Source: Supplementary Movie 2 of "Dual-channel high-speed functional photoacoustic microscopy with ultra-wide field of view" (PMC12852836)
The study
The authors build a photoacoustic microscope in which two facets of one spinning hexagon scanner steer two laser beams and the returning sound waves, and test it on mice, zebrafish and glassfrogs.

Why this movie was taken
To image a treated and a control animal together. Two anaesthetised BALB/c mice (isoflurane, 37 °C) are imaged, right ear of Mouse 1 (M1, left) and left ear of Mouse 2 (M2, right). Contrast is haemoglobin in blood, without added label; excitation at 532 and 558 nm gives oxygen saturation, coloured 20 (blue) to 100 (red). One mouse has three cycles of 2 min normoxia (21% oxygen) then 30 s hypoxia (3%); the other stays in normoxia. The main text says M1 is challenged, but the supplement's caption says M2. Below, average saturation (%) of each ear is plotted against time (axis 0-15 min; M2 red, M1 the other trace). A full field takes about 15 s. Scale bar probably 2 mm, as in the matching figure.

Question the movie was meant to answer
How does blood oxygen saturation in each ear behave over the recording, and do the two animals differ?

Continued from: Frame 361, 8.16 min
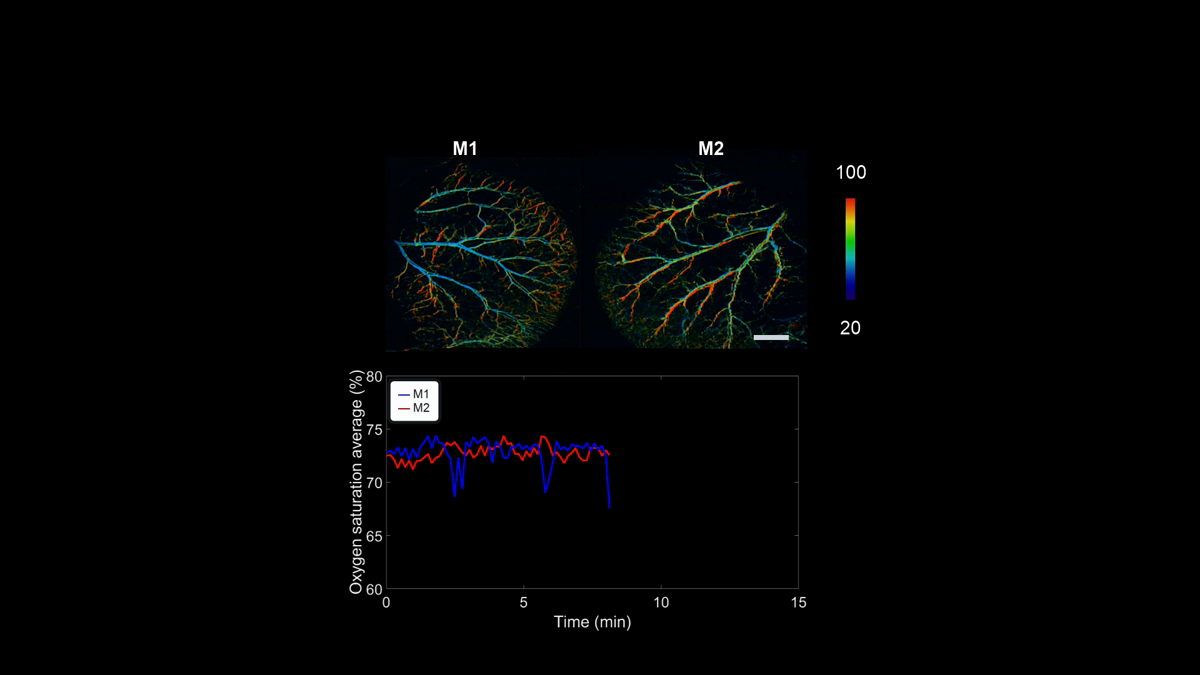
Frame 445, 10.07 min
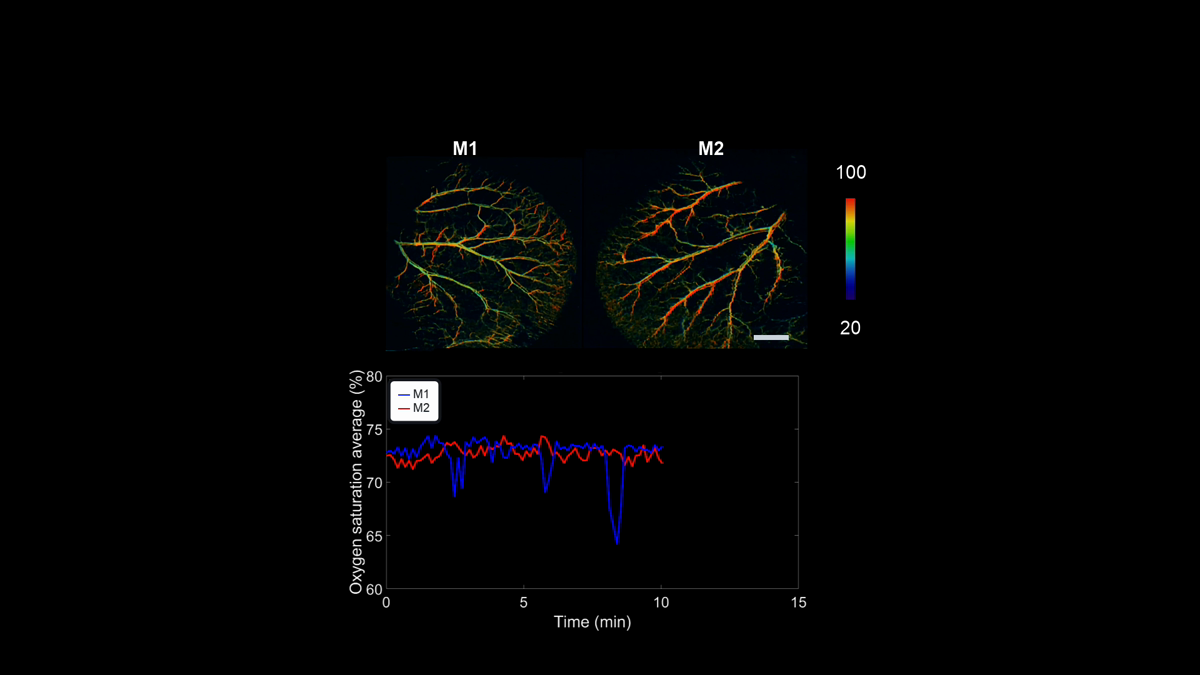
M1's blood bottoms out and then reloads with oxygen, completing a third hypoxic episode. Its average falls to about 64.2% near 8.4 min on the axis, about 5 points below the earlier troughs, and regains about 73% by roughly 8.7 min. Once inspired oxygen returned, the lung could saturate haemoglobin within a few breaths and circulation clear the poorly loaded cells. M1 then holds near 73–73.5% without overshoot. No further dip follows yet, but a fourth cycle at the last spacing would not be due before about 10.3 min. The greater depth could mean stronger hypoxia or a scan better timed to the minimum.

M2's average stays within about 71.5–73.5%, so M1 is very probably the challenged mouse. Trough to trough, the last interval is about 2.6 min, close to the scheduled 2.5.

M1's trunks recover from about 46–51%, but both ears' trunks then read lower again, near 9.3–9.6 min, and rise while the averages barely follow, again favouring shared measurement drift. Some fine-vessel signal near M1's lower margin fades just after recovery and has partly returned by the end, through changed capillary filling or weaker detection; it was as weak at the opening, so it need not follow from hypoxia.

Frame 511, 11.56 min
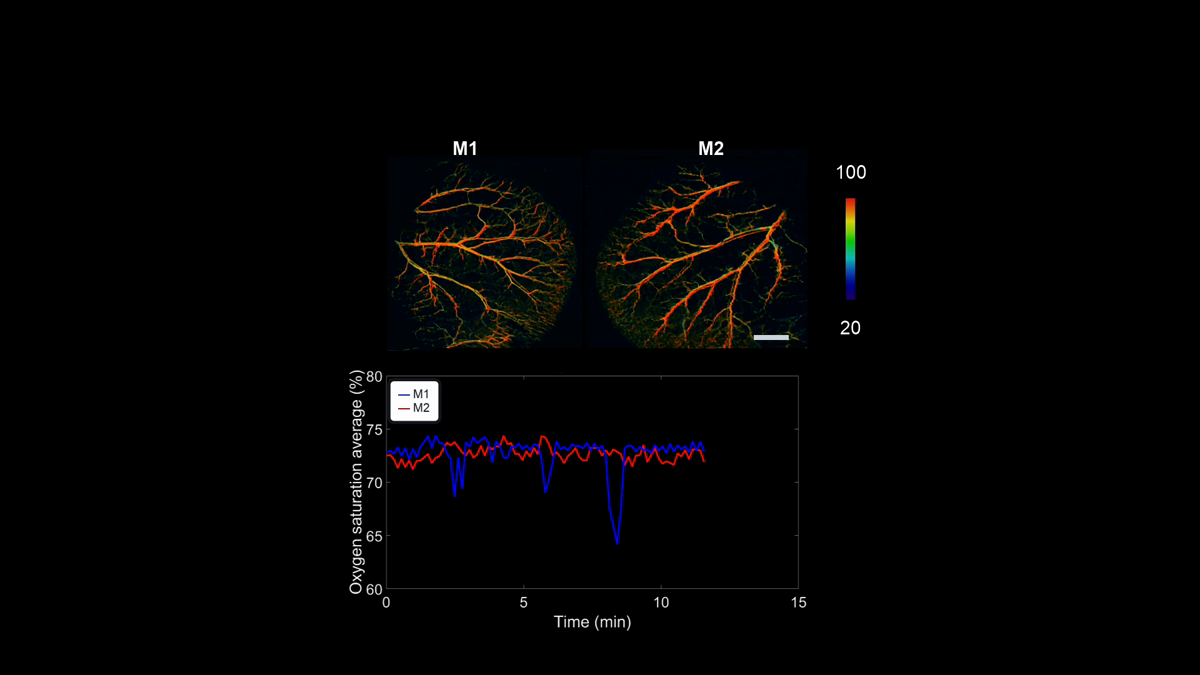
M1's blood stays fully recovered, with no lasting oxygen deficit or overshoot about 3 min after its deepest trough. Its average holds near 73–73.8%, and no fourth dip appears around 11 min, when another cycle would have been due at the last interval. This agrees with three planned challenges followed by normoxia. M2 remains at about 71.6–73.1%, so the two animals are again within about a point or two of each other.

The trunks in both ears rise, then slide by 10.8–11.1 min, M1's central trunk to about 77% and its lower trunk to about 62–65%, with a smaller fall in M2, and then climb to about 90% in most places, while the averages barely follow. With no hypoxic dip, this supports shared measurement drift; still, an average dominated by fine vessels could hide a real change in venous blood, for instance from a shared temperature shift.

Two places near M2's ear base keep their contrast. In the paired vessels, one reads 91–94% while its partner swings between about 71% and 85%, and the first stretch of a short vessel leaving the fork reads only about 57–71% even when its neighbours are above 90%. Both low vessels share part of the map's drift, but staying below their neighbours makes them better vein candidates than M1's trunks.

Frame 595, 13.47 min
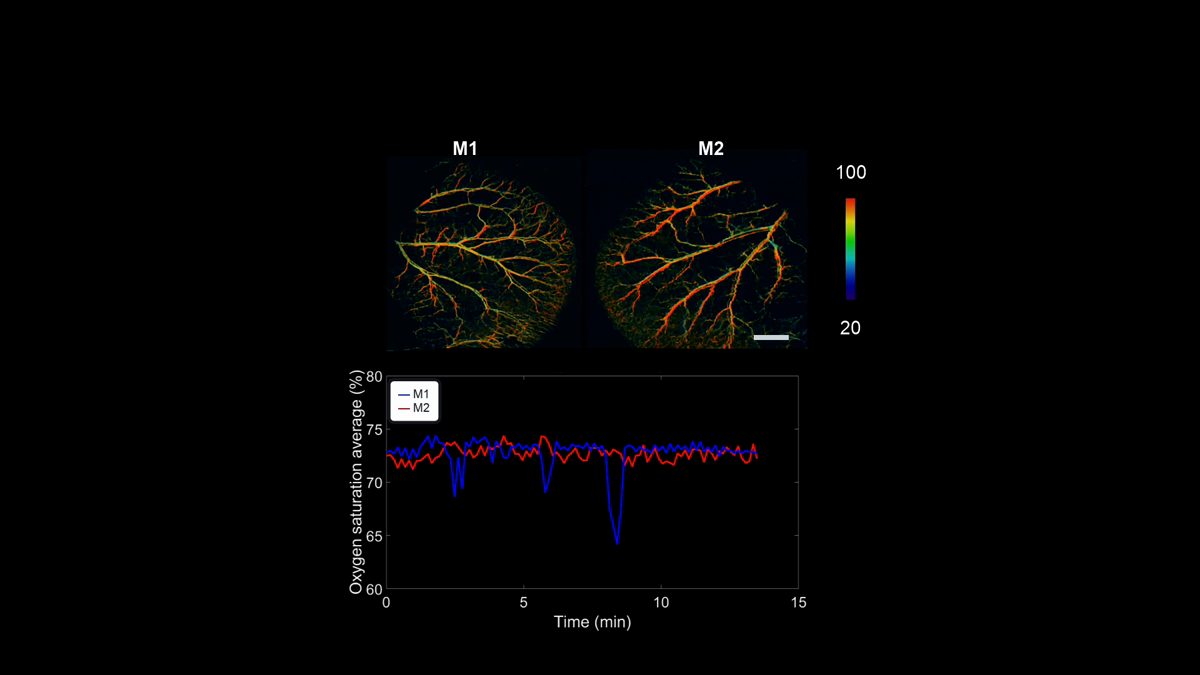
Both mice keep a steady supply of well-oxygenated blood to the ear, and M1 shows no delayed effect of its three challenges about 5 min after the deepest trough. Its average eases only from about 73.3% to 72.8%, while M2 fluctuates between about 71.8% and 73.6%, so the two animals are now practically indistinguishable.

Trunks in both ears slide by 12.2–12.5 min, M1's furthest, with its central trunk near 73% and its lower trunk near 63–67%, then read about 90% again by 12.83 min before starting another mild decline. A slow slide and quick joint recovery, without a matching change in either average, again favours measurement drift over a change in flow or oxygen extraction. The first stretch of M2's short vessel near the ear base rises with the map but only to about 69%, still far below its neighbours, as venous blood would.

M1's point-to-point ripple nearly disappears after about 12.5 min while M2's continues, so my earlier explanation of a shared scan-direction effect is less secure; fading vasomotion in M1 is possible but untested.

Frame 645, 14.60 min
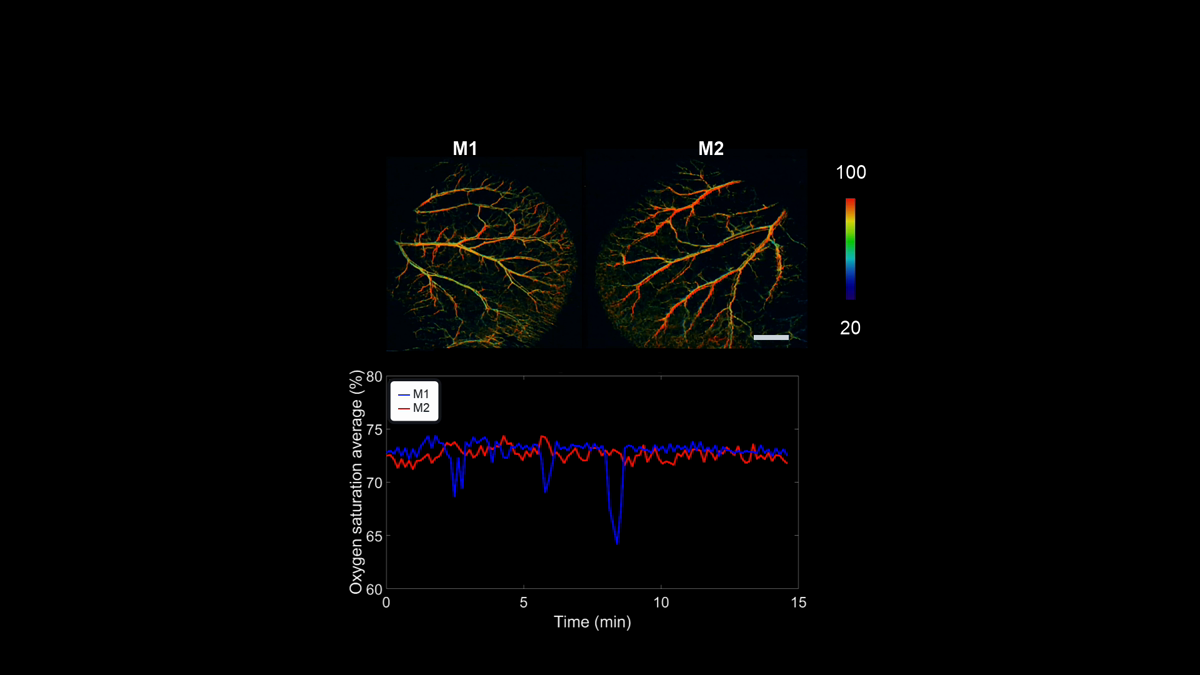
Both mice end with steady ear oxygenation, and M1 keeps its recovered baseline about 6 min after its deepest trough. Its average stays near 72.5–73.4%, while M2 stays near 72–72.8% and ends at about 71.8%, still within its earlier range. The trunks in both ears read lowest near 14.4 min, M1's lower trunk most clearly at about 73%, then partly rebound without a matching rise in either average, so this last swing again looks more like measurement drift than changed flow. The first stretch of M2's short vessel near the ear base remains at about 60%, still a good vein candidate.

M1's small ripple returns after 13.5 min, so its brief quieting was not lasting; whether the ripple is vasomotion at all remains unknown.

Over the recording, only M1's average shows three sharp, reversible falls, to about 68.7, 69 and 64.2%, as expected if poorly loaded red cells reach the ear and are then replaced by reoxygenated blood. M2's average shows none, supporting the main text over the caption: M1 was very probably challenged and M2 was the control. The vessel maps alone would not show this so clearly, because M2's trunks also read lower during each of M1's falls.

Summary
Haemoglobin loads oxygen in the lung and releases it to ear tissue, so ear saturation reflects loading, flow and consumption. Both ears began near 72–73% average saturation. M1's blood then desaturated and reloaded three times: to about 68.7% near 2.5 min, with a brief rebound and second dip to 69.4%; to about 69% near 5.8 min; and to about 64.2% near 8.4 min. Each fall and recovery took about 40–50 s, as expected if poorly loaded red cells reached the ear and were replaced after reoxygenation. M1 returned to about 73% each time, with small dips to about 72% near 4 min, and stayed near 72.5–74% after the third episode. M2 stayed at about 71–74.5% throughout. Large trunks in both ears also swung repeatedly between intermediate and high saturation, largely together, while the averages barely followed. Because two separate animals changed together, these swings are probably mostly measurement drift rather than altered flow or extraction.

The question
M1's plotted average showed three sharp, reversible desaturations on a stable baseline; M2's showed only small fluctuations. The animals therefore differed during the dips and were otherwise within about two and a half points of each other. The 5.44 min frame shows the first dip, the 10.07 min frame all three, and the 14.60 min frame no later dip and M2 flat throughout. It supports the main text: M1 was very probably challenged. Inspired oxygen is not displayed, so cause is inferred, and the roughly 3.3 and 2.6 min trough intervals fit the 2.5 min schedule only loosely.

The vessel maps do not answer the question independently. Colours averaged over M2's visible vessels range from about 70% to 91% and tend to move opposite to its plotted average, so the plotted value is not simply the mean of the displayed vessels, and how it was calculated is not shown. M2's map is also at its lowest during M1's three dips. A shared display or calibration step could cause this; some hypoxic gas reaching M2 is less likely, because its average does not fall. M1's branches at the outer margin stay above 90% throughout, so arterial desaturation is not seen, although 3% oxygen lowered both arterial and venous saturation in mouse brain (PMC9110749).

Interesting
M1's third trough is about 5 points deeper than the others. Isoflurane at 1% blunts the breathing response of mice to low oxygen (PMC6737457), and repeated hypoxia might have depressed breathing or circulation further, or the exposure or scan timing differed. I am confident in the difference, not the cause. Pulse oximetry, respiration and inspired oxygen recordings, with varied challenge order and faster scans, would separate these.

M1's average returns to baseline without a sustained overshoot. Post-hypoxic dilation may be weak in the anaesthetised ear, or the averaging may hide it. I am confident about the average, unsure about flow. Simultaneous vessel diameter and Doppler flow measurements, with and without a vasodilator, would test it.

Near M2's ear base, two parallel vessels keep the same order in every map update: one reads about 82–97%, its partner about 53–90%, usually some 20 points lower. They are probably an artery and its vein. The first stretch of a short vessel from the same fork also stays below its neighbours, at roughly 45–87%, and may be venous too. Both low vessels share the map's drift, so my confidence is moderate; flow direction, more wavelengths and a challenge of M2 itself would test it.

